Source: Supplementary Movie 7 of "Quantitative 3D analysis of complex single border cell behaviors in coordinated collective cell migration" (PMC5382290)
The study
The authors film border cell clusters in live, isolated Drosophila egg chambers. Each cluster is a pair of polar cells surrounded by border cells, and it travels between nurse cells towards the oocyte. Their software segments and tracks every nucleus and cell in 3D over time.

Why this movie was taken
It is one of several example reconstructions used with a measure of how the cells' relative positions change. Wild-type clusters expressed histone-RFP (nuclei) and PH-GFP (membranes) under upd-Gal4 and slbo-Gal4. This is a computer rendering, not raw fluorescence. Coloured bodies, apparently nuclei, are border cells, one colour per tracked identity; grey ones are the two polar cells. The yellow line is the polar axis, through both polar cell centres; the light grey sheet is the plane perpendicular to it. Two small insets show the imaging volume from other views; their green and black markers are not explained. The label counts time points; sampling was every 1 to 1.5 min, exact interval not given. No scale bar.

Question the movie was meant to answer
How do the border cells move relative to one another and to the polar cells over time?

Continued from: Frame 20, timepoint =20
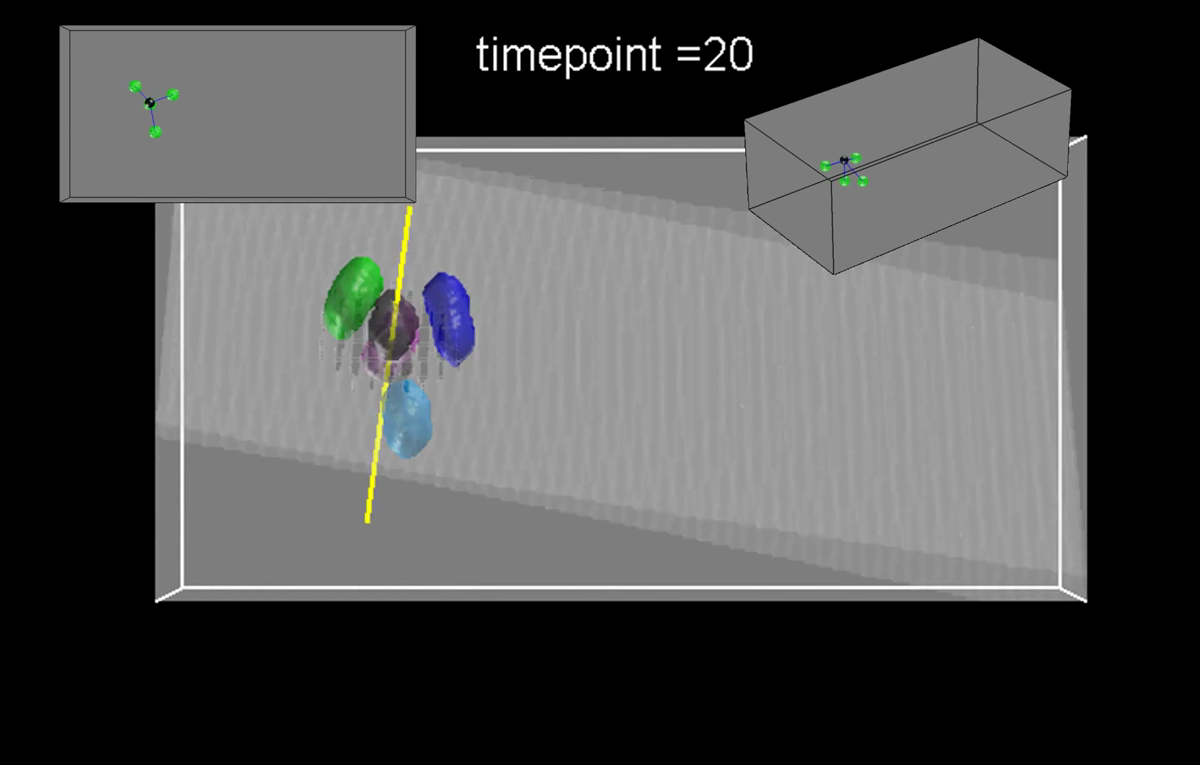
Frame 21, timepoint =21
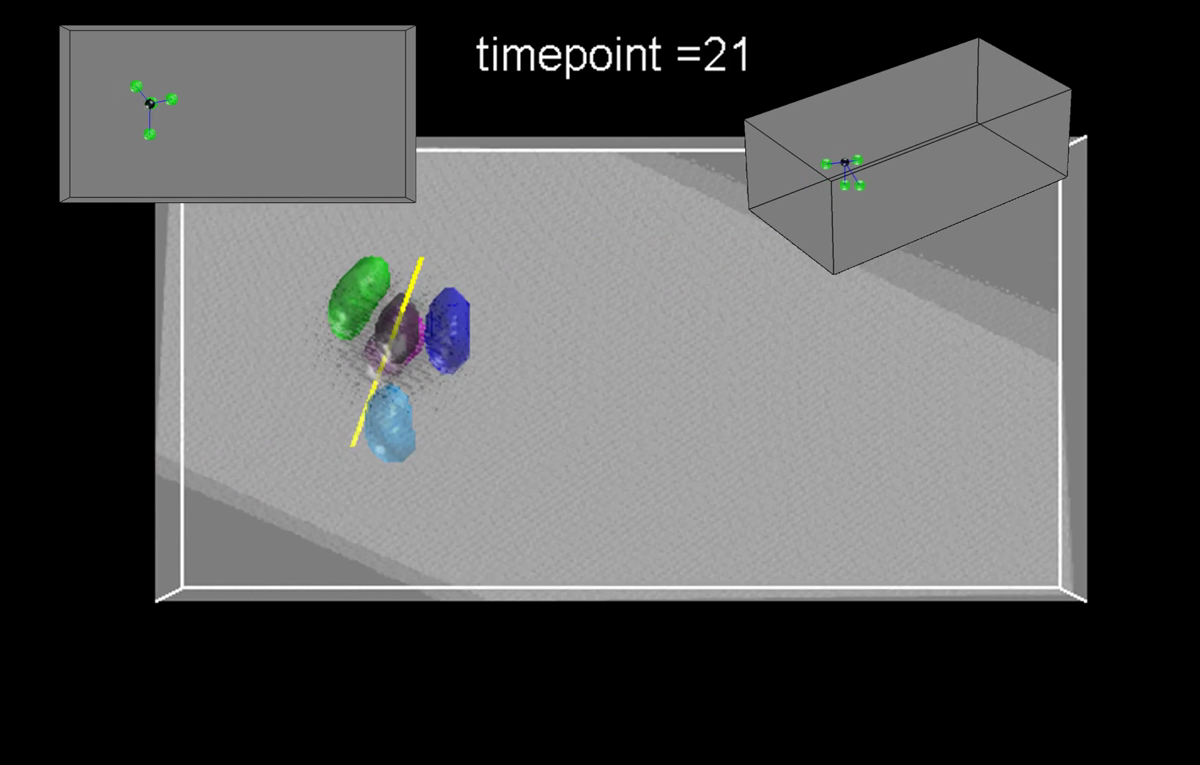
The polar pair keeps turning, now partly in depth, and one of the border cells left behind at timepoint 20 begins to follow. The polar axis swings about 12° further in the same sense. The former capping cell moves round by roughly 10–15°, so it stays 15–20° off the axis, while the other two clearly visible border cells follow by only about 4–7°. Its lag was therefore temporary too, which fits contacts that yield and then drag better than a cell that stays anchored.

The axis also looks much shorter and its perpendicular plane more face-on, so the polar pair probably tips toward or away from the viewer. The border cell nuclei barely shift in either inset, suggesting that the ring does not tip as far, although a small segmentation error in such closely spaced polar nuclei would exaggerate the tilt.

The fourth nucleus remains mostly hidden. Order is kept and the cluster does not advance: unequal border cell pulling probably goes into turning here.

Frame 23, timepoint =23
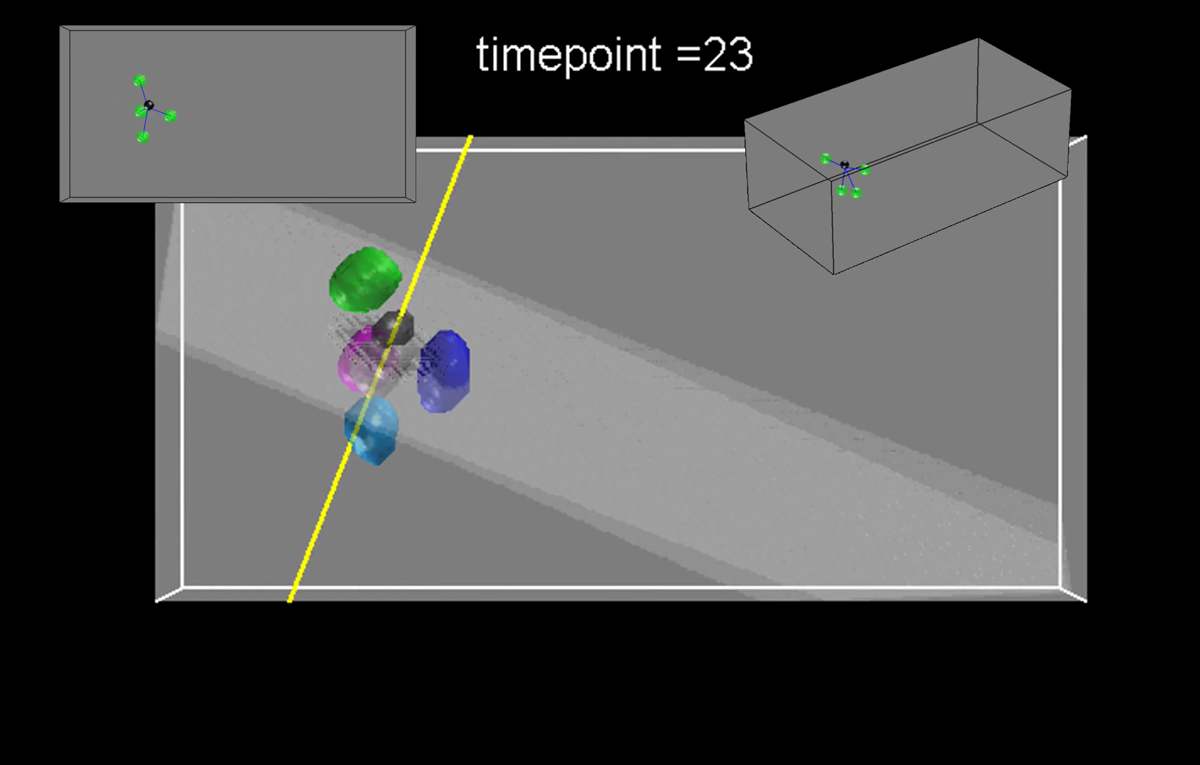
The border cells keep turning around the polar pair while the polar pair stops, and one cell slides well ahead of the others. The polar axis swings about 15° further in the earlier sense, then swings back by nearly as much, leaving almost no net turn in this view. The open-side cell goes on round by roughly 35–40°, mostly in the second step, against about 10–20° for its two visible neighbours. The former capping cell now lies within about 10° of the axis again, largely because the axis returned.

The fourth nucleus emerges from behind the polar pair toward the far flank, so the border cells on that side are also rearranging. The axis levels strongly in depth, undoing the tip at timepoint 21. Elastic recoil of strained polar-cell contacts could explain this reversal, but a polar nucleus also shrinks abruptly, so segmentation may contribute.

The cluster makes no net advance; it is still rearranging in place.

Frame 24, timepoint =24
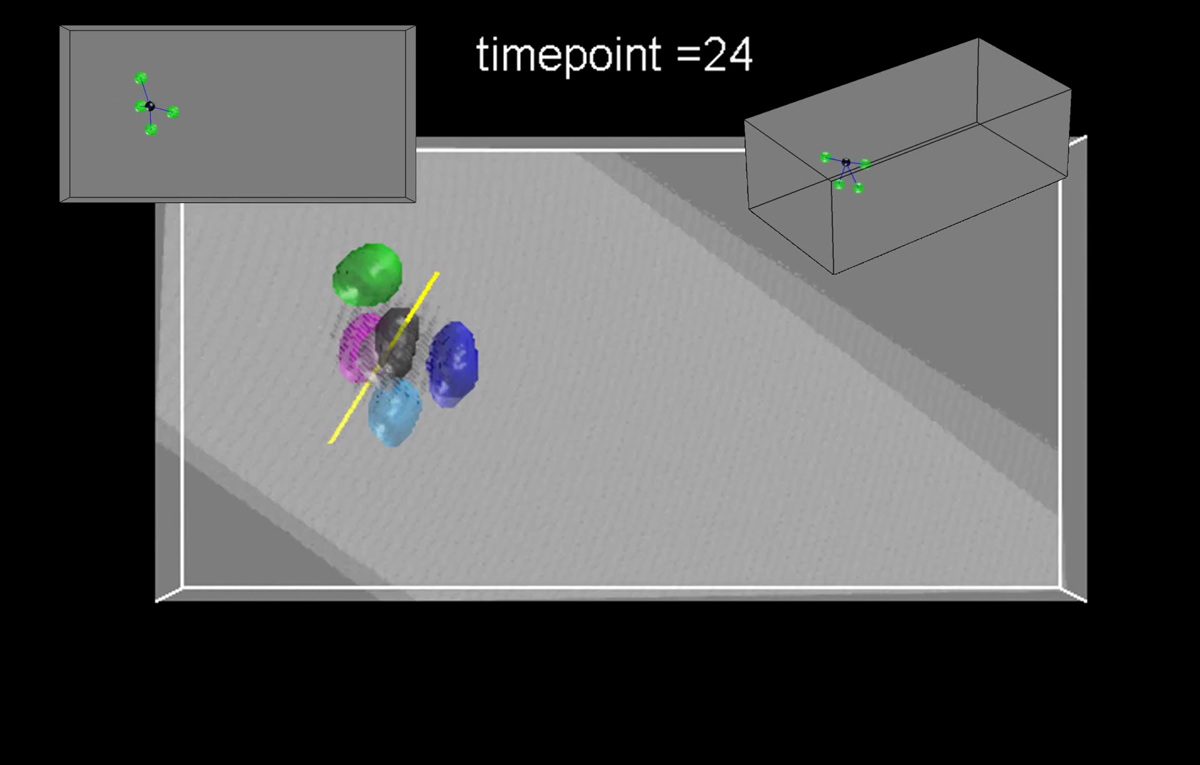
The polar pair and part of its ring now turn in opposite senses, so the shared turning has broken down in this step. The polar axis swings about 11° in this view, reversing its last swing. Meanwhile the open-side border cell and the former capping cell move round roughly 10–15° the other way, and the cell near the other end hardly changes its angle. The former capping cell is therefore well off the axis again, about 35°, without any exchange of order, and its nucleus sits closer to the polar pair.

The axis also tips strongly in depth, with its perpendicular plane more face-on, while the insets show the border cells shifting much less. One polar nucleus, shrunken last time, is large and elongated again, so both the levelling at timepoint 23 and this return may be partly segmentation; that weakens my elastic recoil idea.

The modest border cell shifts could reflect brief tugging against yielding contacts, or nuclear movement within cells. The cluster still makes no clear advance.

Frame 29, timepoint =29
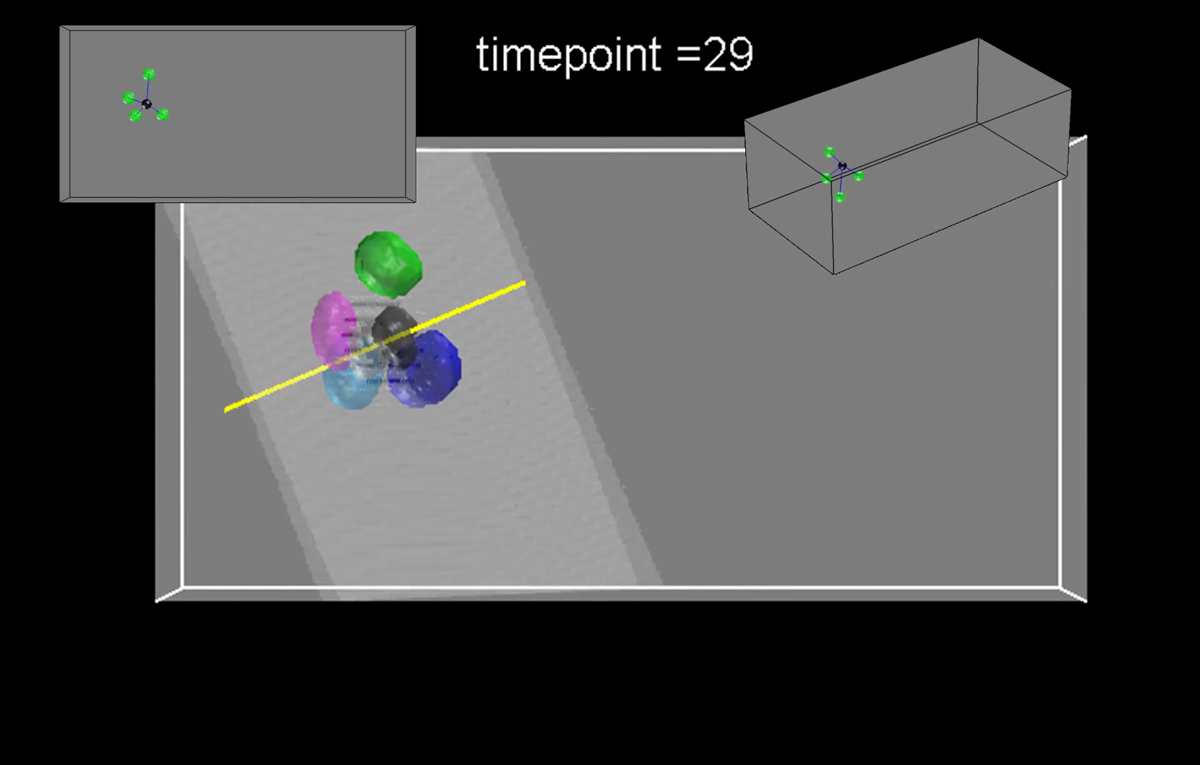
The whole cluster is turning as one body again, so the opposed motion at timepoint 24 was brief. All four border cell nuclei move round the polar pair in the same sense, by about 20° for most and 40–45° for the former capping cell, which slips partly behind the polar pair. Their order is kept, and both insets show this shared turn, so it does not rest only on the closely spaced polar nuclei.

The polar axis first swings back slightly, then follows in two bursts of about 20°, for a net 35°, and levels in depth. Its ends now point between border cells instead of at one. The ring moves more gradually, so the polar pair may be dragged along when its adhesive contacts yield; fluctuating polar nuclear outlines could also produce some of this jerkiness.

Over these 5–7.5 minutes the polar pair makes no net advance. Sustained, unequal border cell traction on nurse cells probably turns the cluster in place, though traction is not shown.

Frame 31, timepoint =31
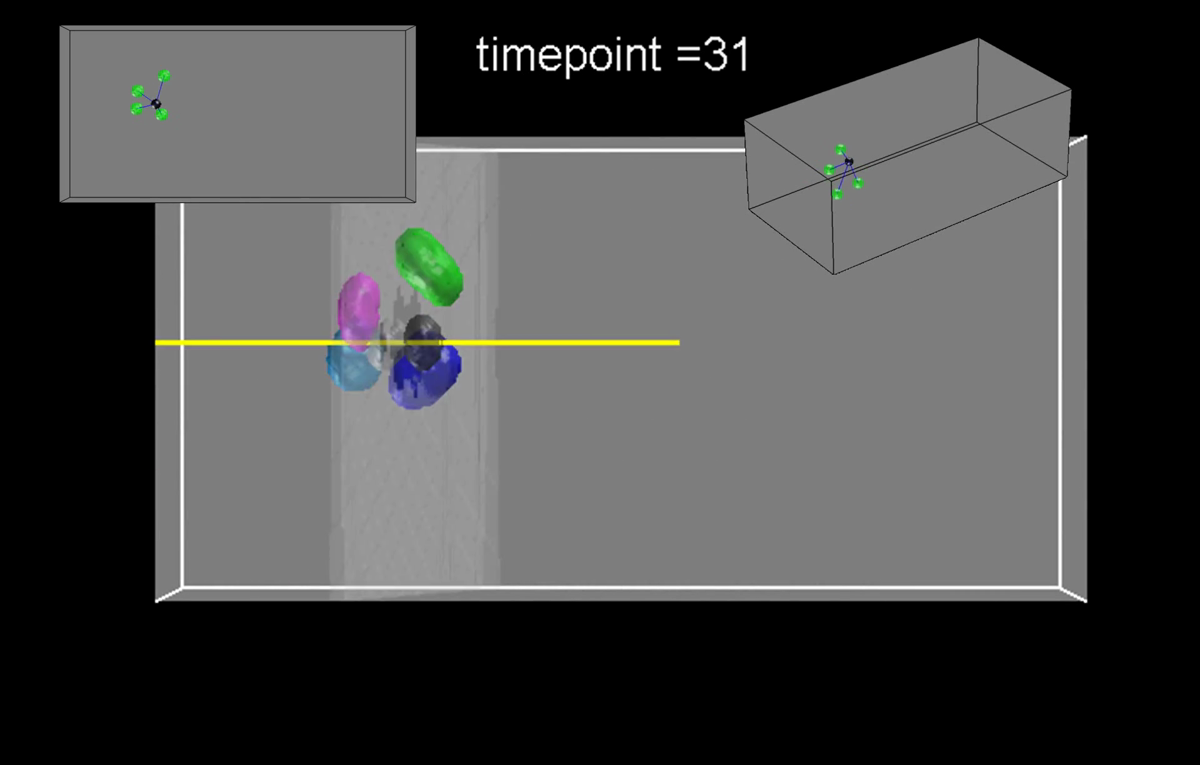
The cluster keeps turning as one body, and the polar pair now also shifts slightly toward the open space. The polar axis swings about 7° and then 16° in this view, while the border cells move round the polar pair in the same sense, by only about 10° for the cell set apart from the rest and roughly 20–35° for the others. Order is kept. Part of these angular changes comes from the polar pair moving past its neighbours: it advances by about a third of a nuclear length, mostly in the first step, together with the set-apart cell and the upper of the two cells away from the open space, while the lower of those two and the cell overlapping the polar pair make almost no advance.

Such uneven motion would fit some border cells pulling while others hold, but no protrusions or forces are drawn. The axis levels strongly in depth, though polar nuclear outlines still fluctuate. An earlier shift this way reversed at timepoint 20, so this is not yet sustained migration.

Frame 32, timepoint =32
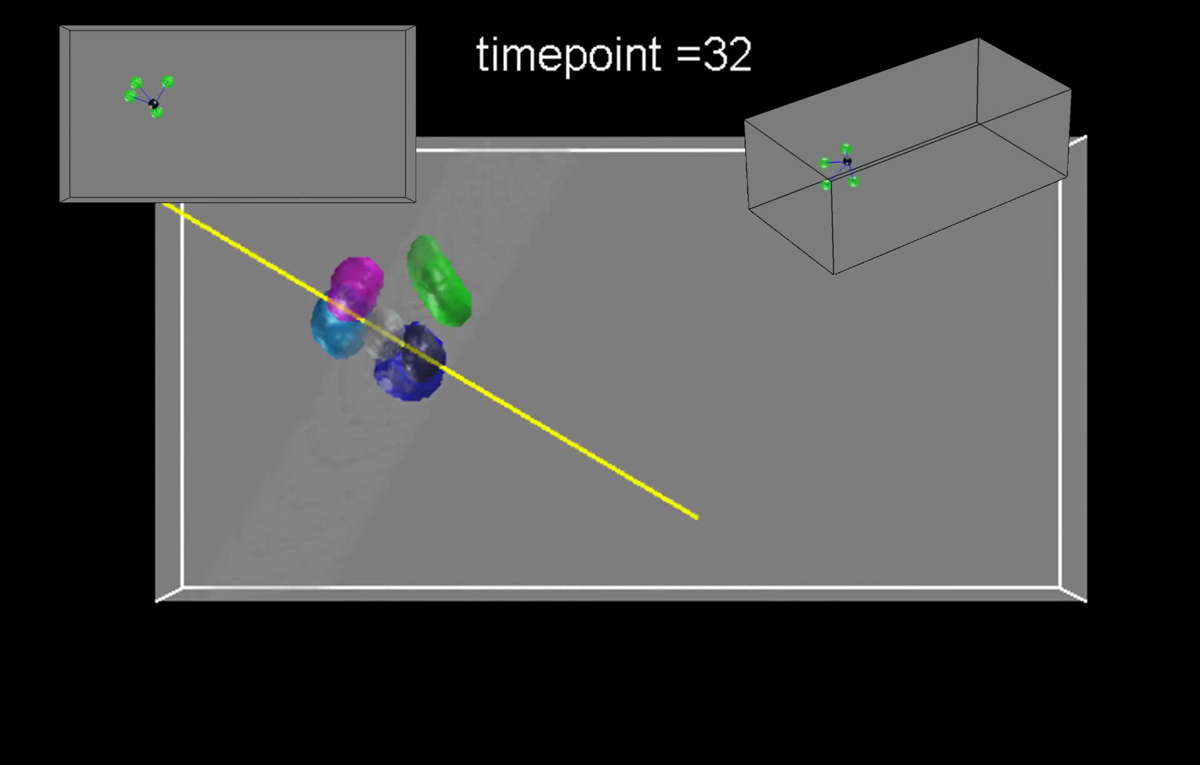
The cluster turns in place again, and the polar pair turns faster than most of its ring. The polar axis swings about 30° in this view and levels slightly further in depth, while all four border cell nuclei move round it in the same sense. Only one, the lower cell of the two on the side away from the open space, keeps pace, at 30–35°. It closes on its neighbour there, which turns only about 13°, as does the set-apart cell. The cell overlapping the polar pair also follows, but sits too close to the centre in this view to measure well. Order is kept, and one inset shows the same uneven turn.

The keeping-pace cell may be pulling the polar pair through its adhesive contacts, or being carried by it; nuclei alone cannot tell which drives.

The polar pair does not extend its advance at timepoint 31, while the set-apart cell moves slightly forward and the keeping-pace cell moves back: opposed displacements that yield rotation, not migration.

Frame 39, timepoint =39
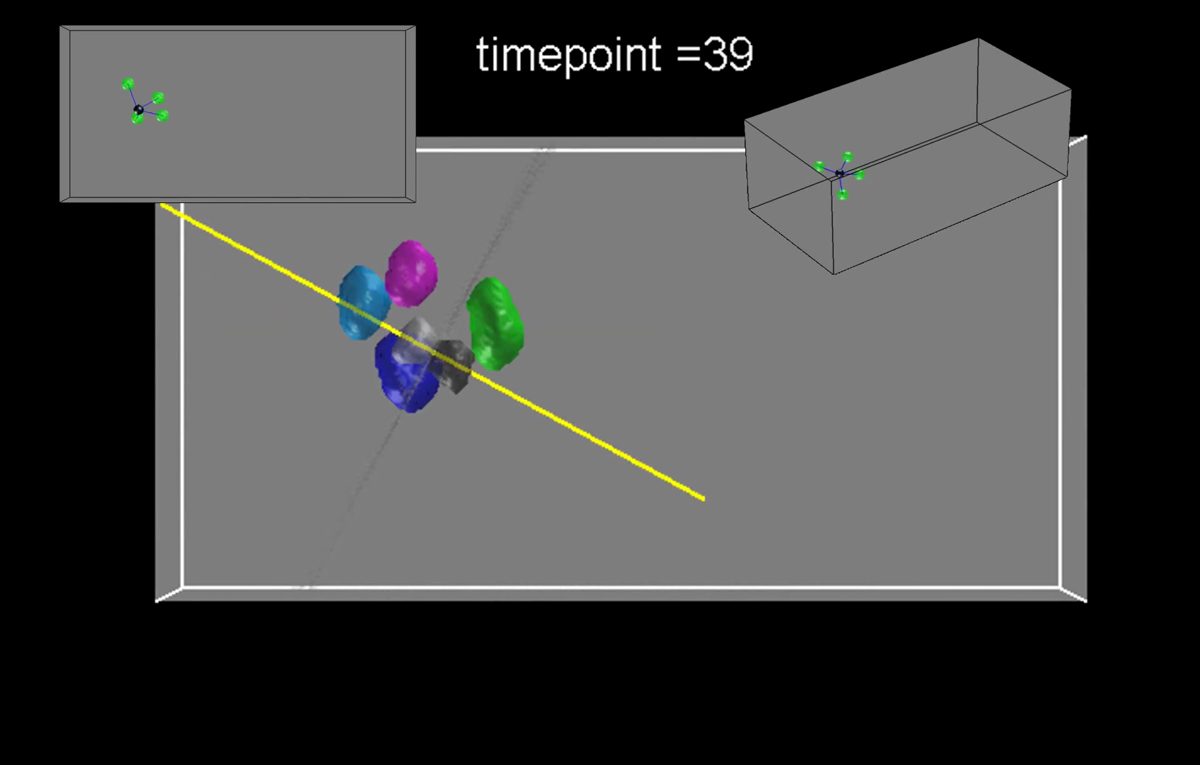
The border cells keep turning around the polar pair while the polar pair, on balance, does not, so the ring slides past it. All four border cell nuclei move in the same sense as before: about 15–25° for the two cells away from the open space, roughly 35° for the set-apart cell, and apparently more for the fourth, which passes from behind one polar nucleus to the other. The polar axis backs up about 15°, swings forward about 20°, reverses and recovers, for almost no net turn, though it levels in depth. Order is kept, yet a different cell now caps the axis.

This slippage probably means E-cadherin contacts are yielding or remodelling faster than the ring can drag the polar pair, though contacts are not drawn.

The polar pair also advances about half a nuclear length toward the open space, mostly over the last two steps, with three border cells following while the fourth barely advances. Only the main view can show this, because the insets restart from timepoint 1 at timepoint 33. A gain made mostly in two steps is not yet sustained migration.

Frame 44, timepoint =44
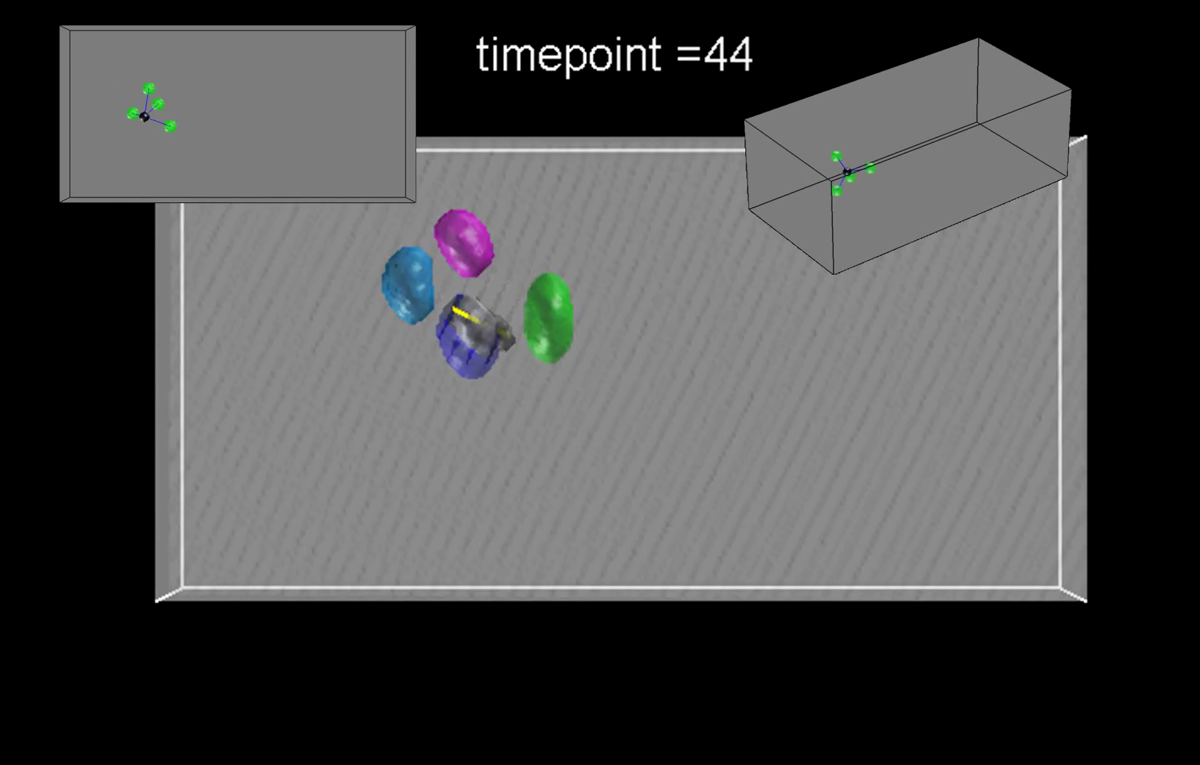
The cluster now advances as a unit, its clearest collective translation so far. Over these 5–7.5 minutes the polar pair and all four border cell nuclei move toward the open space, drifting sideways too, by about two-thirds to three-quarters of a nuclear length. After a pause around timepoint 41 the advance resumes and holds, so the gain at timepoint 39 was the start of real movement and not a fluctuation.

In this view the ring almost stops turning: only the foremost border cell shifts, by roughly 10–20°, and order is kept. Border cell traction on nurse cells may now be better aligned, pulling the group forward rather than round, but no protrusions are drawn.

The polar axis swings about 20° and returns, while tipping until it points nearly along the line of sight. The border cells' own depth positions are no longer shown, so whether the ring rolls with it is unknown. One polar nucleus is small and partly hidden, so segmentation may exaggerate the tilt.

